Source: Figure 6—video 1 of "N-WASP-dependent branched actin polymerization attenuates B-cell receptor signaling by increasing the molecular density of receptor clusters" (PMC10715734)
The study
The authors place mouse splenic B cells on planar lipid bilayers carrying a laterally mobile pseudo-antigen, a Fab' fragment that binds the B-cell receptor (BCR), and ask how actin regulators affect the cell's contact zone and its BCR clusters.

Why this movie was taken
To follow contact zone and antigen together, live at 37 °C. Top row (A, C, E): interference reflection microscopy (IRM), showing where the membrane contacts the bilayer. Bottom row (B, D, F): TIRF of AF546-labelled Fab' on the bilayer, as an intensity map (purple low, yellow-white high), used as a readout of BCR gathering. Columns: wild-type cells with CK-689 (inactive control) or CK-666 (Arp2/3 inhibitor, 50 µM) added before or after maximal spreading (0 or 2 min); wild-type cells with DMSO or wiskostatin (Wisko, N-WASP inhibitor, 10 µM); flox control and B-cell-specific N-WASP knockout (cNKO) cells. One frame per 2 s, played at 20x; clock in min:sec, blank in the first frame. Scale bar given as 2 µm.

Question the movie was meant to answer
How do the contact zone and the Fab' signal within it change over time, and do they differ between conditions?

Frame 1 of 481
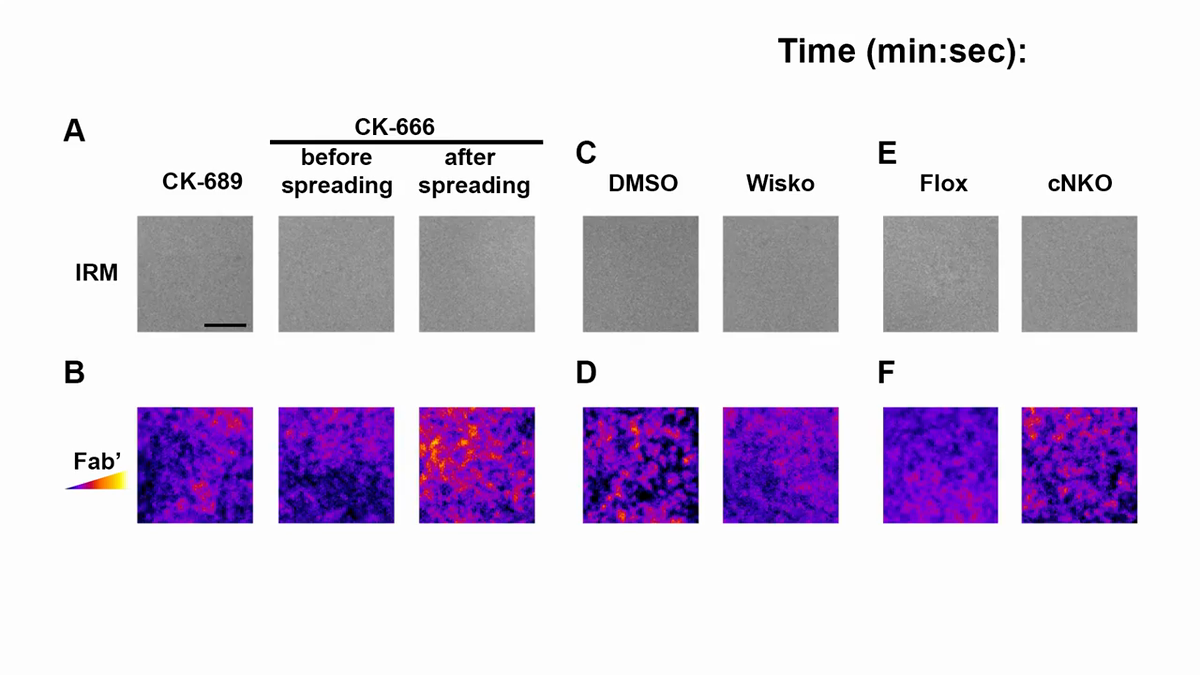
Each field is a stage for one mouse B cell meeting antigen on a membrane. The bilayer carries Fab' fragments that diffuse laterally, much as antigen does on a presenting cell. From other work, BCRs that bind such ligand gather into microclusters and signal. N-WASP and related factors then activate Arp2/3, which nucleates branched actin. That actin pushes the membrane outward so the cell spreads and meets more antigen; later the cell contracts and draws the clusters toward the centre. The experiment disturbs this machinery by blocking Arp2/3 before or after spreading, inhibiting N-WASP, or deleting it in B cells, and asks how the contact zone and antigen gathering change.

No cell has made close contact yet: IRM shows the even grey of bare bilayer in all seven fields, without the dark patch of an adhering membrane. Slight central mottling in the flox field could be a cell hovering just above, but that is a guess. The Fab' is scattered in irregular speckle with no cell-shaped accumulation, so this is antigen before receptors have collected it. The brighter patches in the after-spreading field lie over bilayer without contact, so they probably reflect uneven background and display scaling rather than BCR clusters. They set the baseline for each field.

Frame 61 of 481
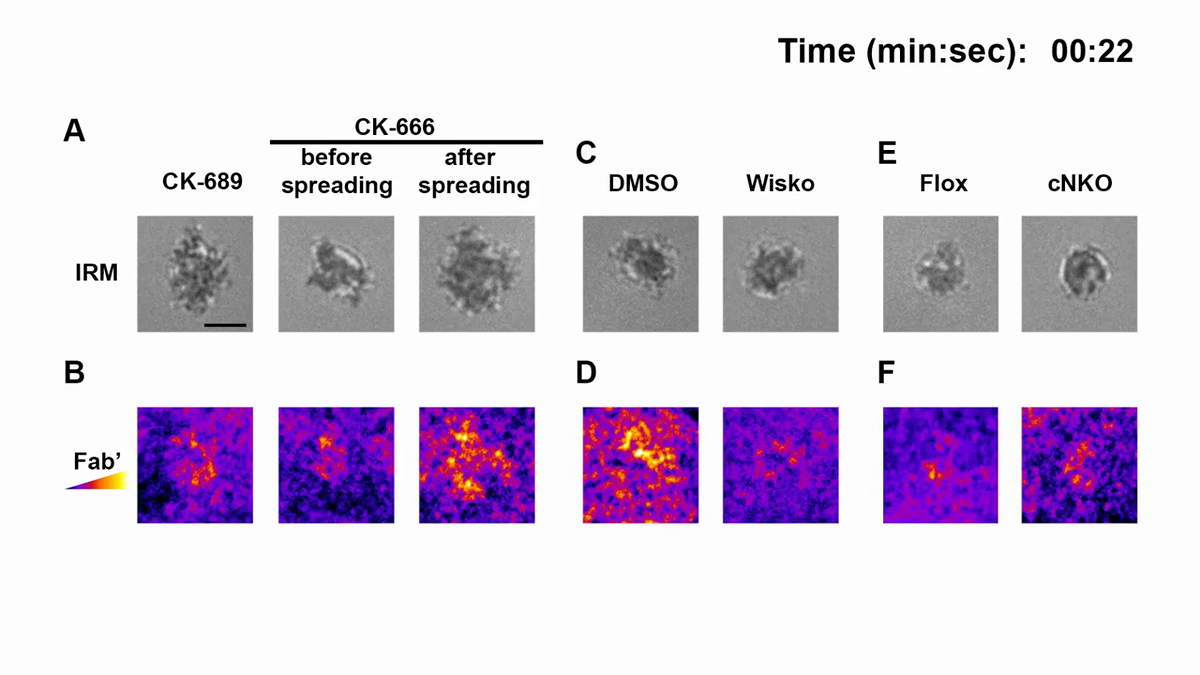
All seven B cells have settled and begun adhering: IRM shows concentric fringes from each rounded underside hovering above the bilayer by 0:00, then irregular dark patches where membrane makes close contact. The flox fringes came early, supporting the earlier guess of a cell hovering there. The fastest spreading, over about 15 s, is in the CK-689 cell and the "after spreading" cell, which has no CK-666 yet and so serves as an untreated cell. Their ragged margins fit protrusions probing outward, probably pushed by branched actin.

The cell given CK-666 at the start has a smaller contact than these two, with a raised, bright rim, but it is already larger than the DMSO and flox control contacts. Cells differ this much without any drug, so a role for Arp2/3 in early spreading cannot be read from it. Wiskostatin and DMSO contacts are similar so far, and flox and cNKO are both small, so N-WASP's role is not yet evident.

Fab' puncta now gather beneath the contacts, probably BCRs capturing mobile antigen, most clearly in the "after spreading" cell and faintly with wiskostatin. The DMSO background flickers across the field, so only its central clusters count.

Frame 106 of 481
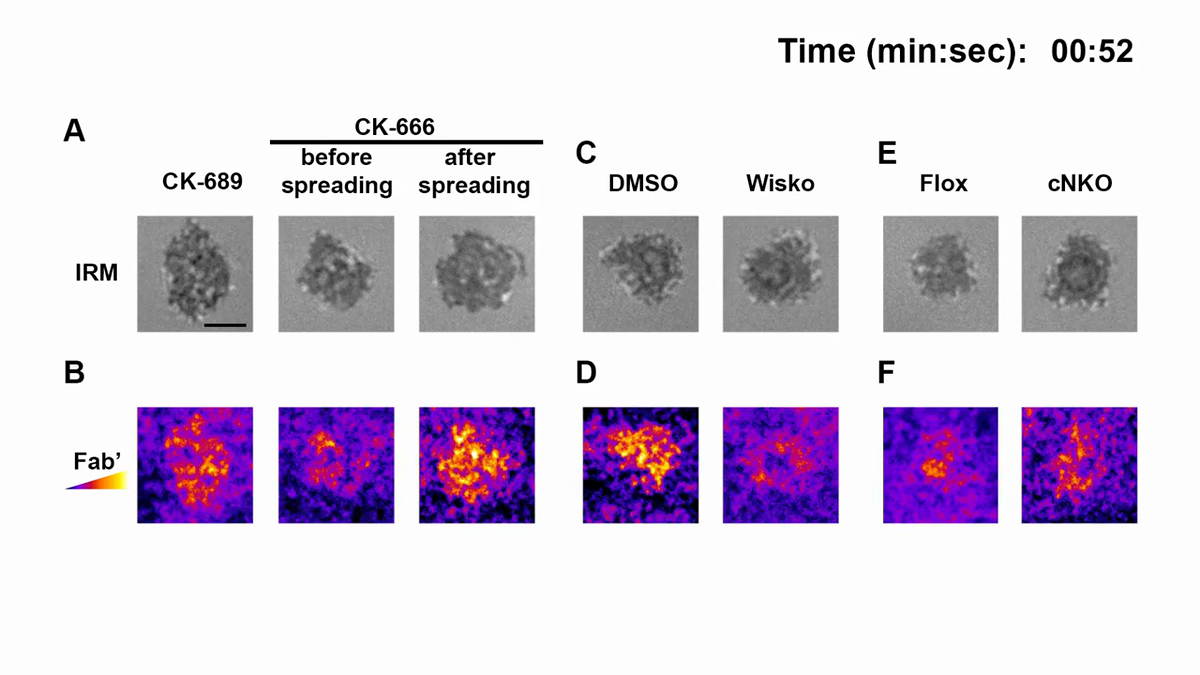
The B cells are all still spreading while they begin collecting antigen. The CK-689 contact has grown by about two thirds since 0:22 and the still-untreated "after spreading" contact by about a third, and both are now close to their fullest size so far. The slower cells catch up: DMSO and wiskostatin contacts more than double and reach similar sizes, and flox and cNKO also double, the cNKO cell adding a ragged fringe around its first round contact.

The early-CK-666 cell also flattens its raised rim and fills out a contact as large as the DMSO one. Arp2/3 inhibition here does not prevent spreading, and any slowing lies within the differences between control cells; residual Arp2/3 activity or formin-built actin could carry it.

Fab' rises under most contacts, with puncta joining into irregular networks in the CK-689, "after spreading" and DMSO cells, probably as more BCRs bind and trap diffusing antigen. Gathering is weaker with early CK-666 and wiskostatin, but also in the flox control, and brightness between fields may not be comparable. The clusters remain dispersed, and no contact is clearly contracting yet.

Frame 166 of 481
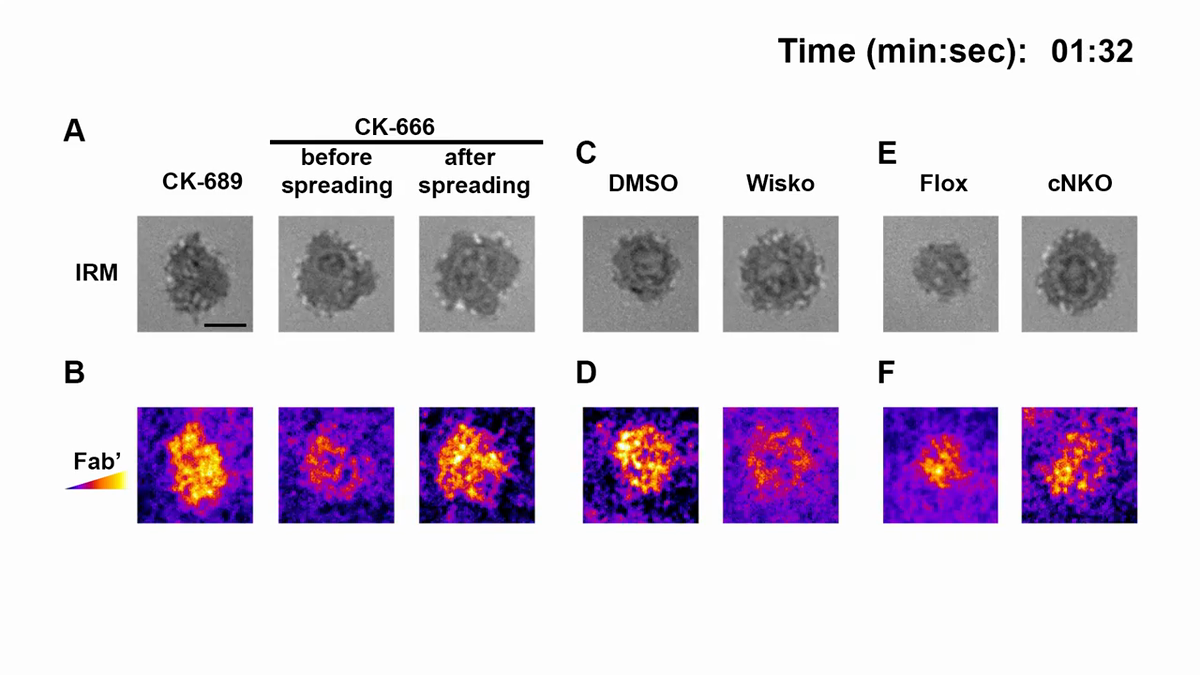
The control B cells are moving from spreading into contraction, while cells with impaired branched-actin machinery go on widening their contacts. The CK-689 cell pulls in its ragged extensions and loses about 14% of its contact area, and the small flox contact tightens by about 8%. The DMSO cell retracts its pointed extension and becomes rounder, with almost no net loss of area. Their Fab' becomes brighter and more compact, most strikingly in the CK-689 cell, where the network fills in to a nearly continuous mass. Inward actin flow, perhaps with myosin, probably crowds BCR-antigen clusters together while more Fab' is captured.

By contrast, the early-CK-666, wiskostatin and cNKO contacts have enlarged by a third or more. Their Fab' rises modestly but stays scattered, ring-like under wiskostatin. This suggests that N-WASP and Arp2/3 help end spreading and start contraction, although delayed spreading could also explain the difference. In fixed-time studies, cNKO B cells likewise reached larger contacts and contracted later than controls (PMC3818172).

The "after spreading" cell is still untreated yet remains broad, so contraction timing varies between normal cells. Its Fab' network redistributes without clear compaction, setting the baseline before CK-666 arrives at 2 min.

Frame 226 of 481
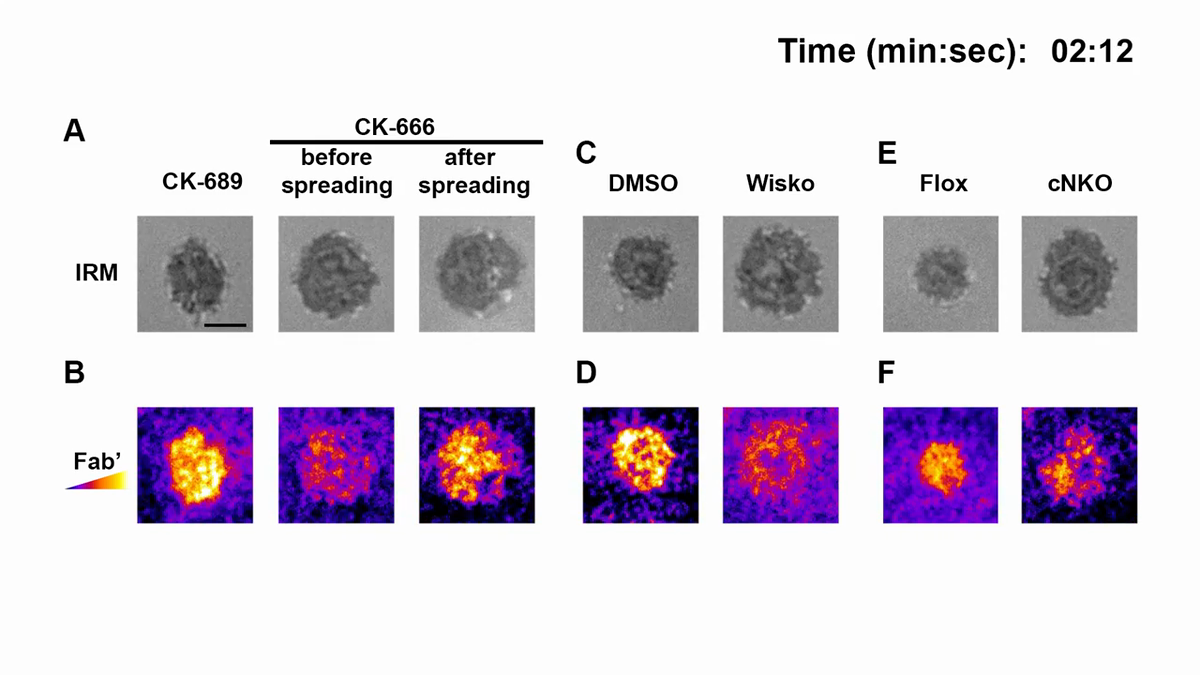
The control B cells continue compacting antigen within small contacts, while cells with impaired Arp2/3 or N-WASP are still spreading under loose clusters. The flox cell contracts most in this interval, losing about 12% of its contact, the CK-689 contact narrows by about 8%, and the DMSO contact shrinks only slightly. Fab' brightens into a dense mass in CK-689 and DMSO and fills in more evenly in flox. Continued antigen capture within a shrinking area, helped by inward actin flow, probably explains this.

The early-CK-666 and wiskostatin cells round out and widen by another 13 to 14%, and the cNKO contact by about 6%. Their Fab' remains dim and scattered: wiskostatin keeps a sparse centre, and cNKO clusters sit in separate patches. Because these cells are still enlarging, prolonged spreading and a failure to contract cannot yet be told apart.

The "after spreading" cell had already begun widening again, by about a tenth, before the drug. CK-666 has now been on it for about 12 s. Its margin looks smoother and one flank brightens in IRM, perhaps membrane lifting locally, and its Fab' network is uneven, too early to attribute to Arp2/3 loss.

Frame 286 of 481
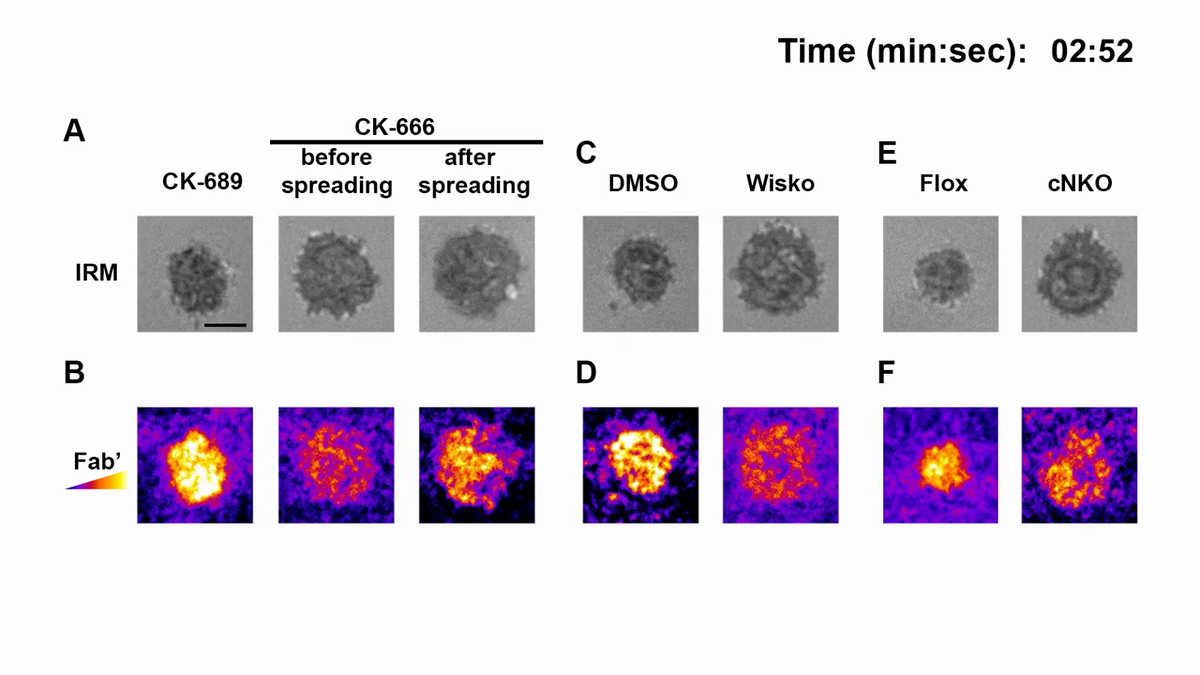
The control B cells are settling into a contracted contact while still concentrating antigen. The CK-689 and DMSO contacts shrink only slightly now, yet CK-689 Fab' saturates further and the gaps in the middle of the DMSO cluster fill in. The small flox contact holds its size as its Fab' peak brightens centrally. Clusters are probably still being drawn inward, with new antigen captured, after most edge retraction is over.

The "after spreading" cell has now had about 52 s of CK-666, and its contact is about 12% larger than just before the drug. Its Fab' stays uneven, sparse on one flank, and does not condense. This fits a need for Arp2/3 in stopping spreading and starting contraction, although this cell was already widening before CK-666.

Early-CK-666 and wiskostatin cells remain wide with dim, scattered Fab'. The cNKO contact still grows, and its underside develops clearer concentric IRM bands, suggesting membrane at varying heights. Its separate patches partly link into a ring around a sparse centre: antigen accumulates without centralising.

Beside the DMSO contact, outside the area it has covered, a small body brightens in IRM near 2:12 and turns dark by about 2:24. Fab' collects there a few seconds later, as if a fragment or fine extension of the cell settled onto the bilayer.

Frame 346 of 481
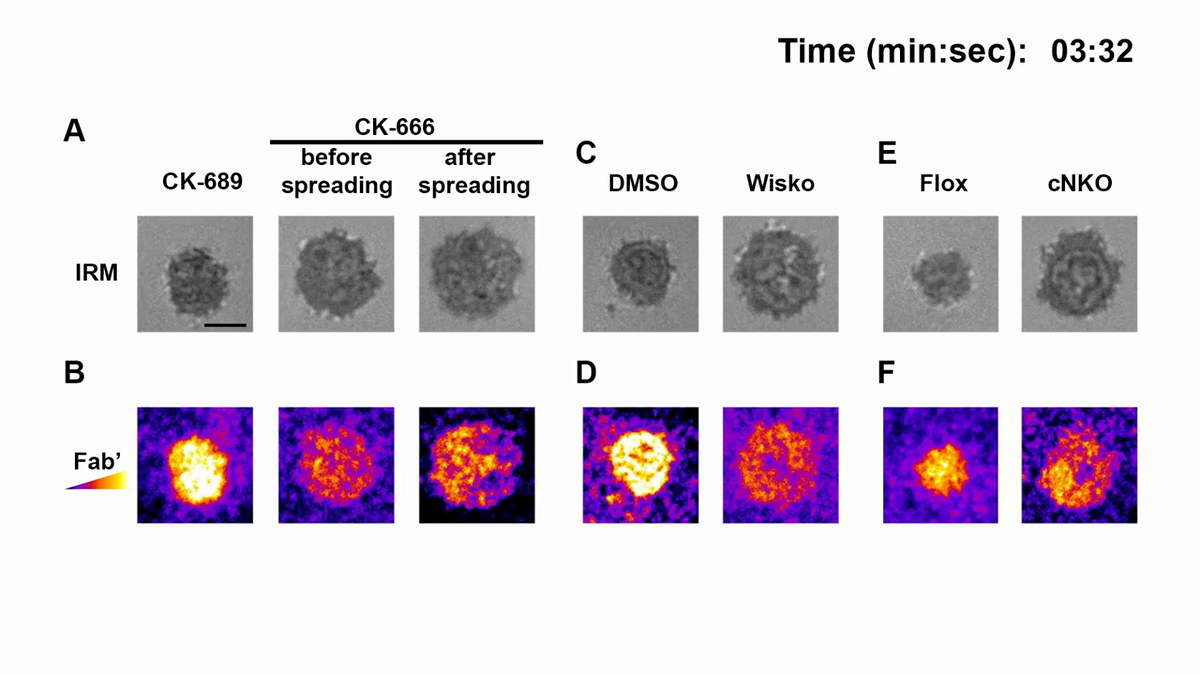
The control B cells now mostly hold a contracted contact with antigen gathered in it, while the "after spreading" cell, about 92 s into CK-666, is still spreading: its contact is now over a fifth larger than just before the drug. Its flank, which looked lifted in IRM, darkens again as membrane probably re-adheres. Fab' in that sparse sector rises and then falls back, and the bright central patch loosens, leaving clusters spread across the contact. Because this cell spread before Arp2/3 was inhibited, its behaviour supports a role for branched actin in contraction and clustering, though one cell that was already widening cannot prove it.

The CK-689 contact keeps its area around its dense Fab', and the DMSO contact becomes smoother and rounder. The sharp DMSO brightening at 3:32 lasts one capture and includes the surrounding bilayer, so it is not evidence of new capture. Flox stays small, its Fab' rising only slightly.

Early-CK-666 and wiskostatin cells stay wide, with Fab' scattered. The cNKO contact grows a further 7% and keeps its banded underside. Its clusters brighten mainly on one flank of the sparse centre, so antigen can accumulate there without centralising.

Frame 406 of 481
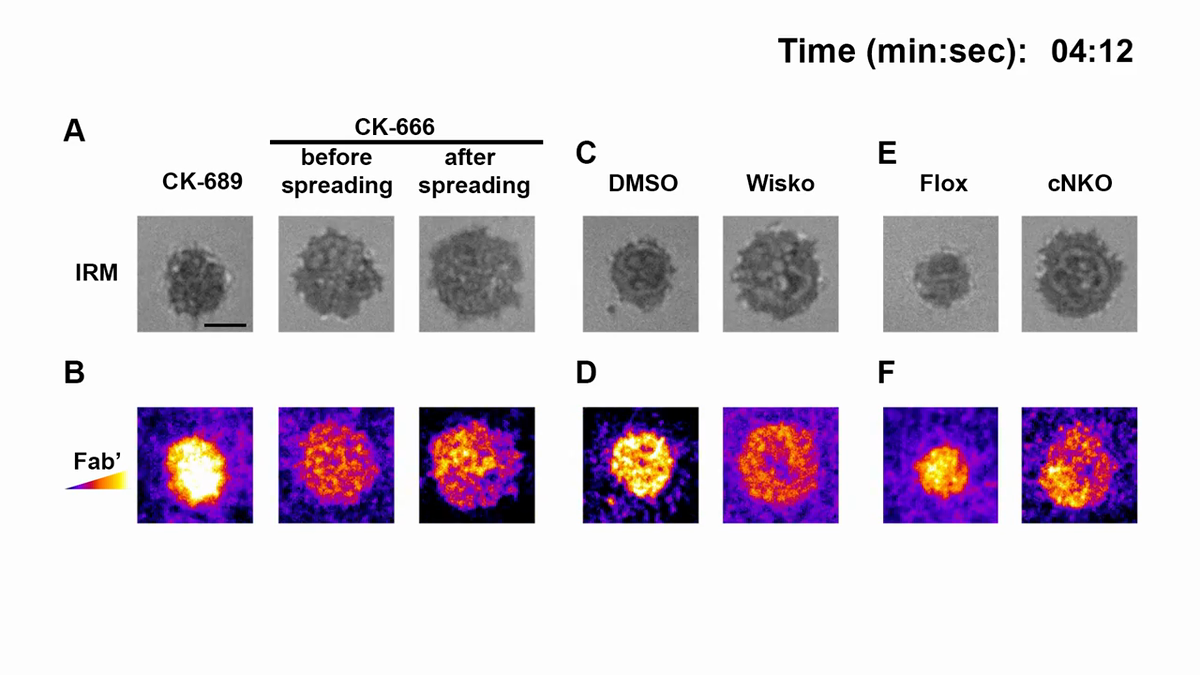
The control B cells have reached a near-steady contracted state, while cells with impaired Arp2/3 or N-WASP remain spread but keep remodelling. CK-689, DMSO and flox contacts barely change in area and their Fab' stays compact. The DMSO brightness rises and falls with its surrounding bilayer, so no gain or loss of antigen can be read from it.

The "after spreading" cell, about 132 s into CK-666, levels off at a contact more than a quarter larger than before the drug. One flank becomes notched and its Fab' stays weaker there, so the edge withdraws locally without the whole contact shrinking or the clusters condensing. The early-CK-666 margin becomes more scalloped, and its underside gains bright IRM patches, probably where membrane lifts. Residual actin or myosin may drive such uncoordinated edge movements.

Wiskostatin Fab' now forms a fuller ring around a sparse centre. The cNKO clusters do not close into a ring: antigen remains weighted to one flank, without centralising.

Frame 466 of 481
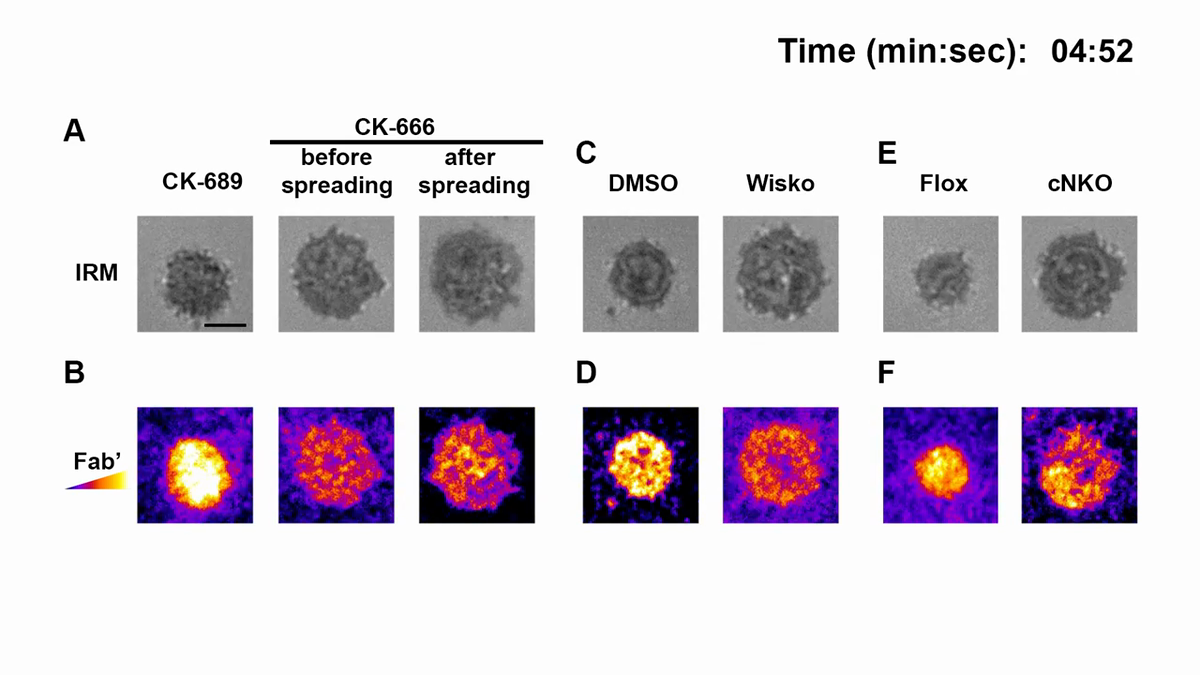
The system is close to steady state: control B cells hold a contracted contact with gathered antigen, while cells with impaired Arp2/3 or N-WASP stay spread and have not condensed theirs. The CK-689, DMSO and flox contacts change little and their Fab' stays compact, so inward forces and adhesion are probably near balance.

The "after spreading" cell, about 172 s into CK-666, keeps its notched, broad contact. Fab' rises on its sparse flank by about a fifth while the brighter network loosens slightly, so its clusters are evening out across the contact instead of maturing into a dense mass. The early-CK-666 cell pushes out a pointed lobe on one side and enlarges slightly, showing that its edge still moves, perhaps through formin-built actin, without overall contraction.

Wiskostatin keeps its Fab' ring, and cNKO clusters form an open arc around a sparse centre. The DMSO underside also carries concentric IRM bands, so such banding cannot be tied to N-WASP loss. With one cell per condition, the contrast supports but does not prove a role for N-WASP–Arp2/3 in contraction.

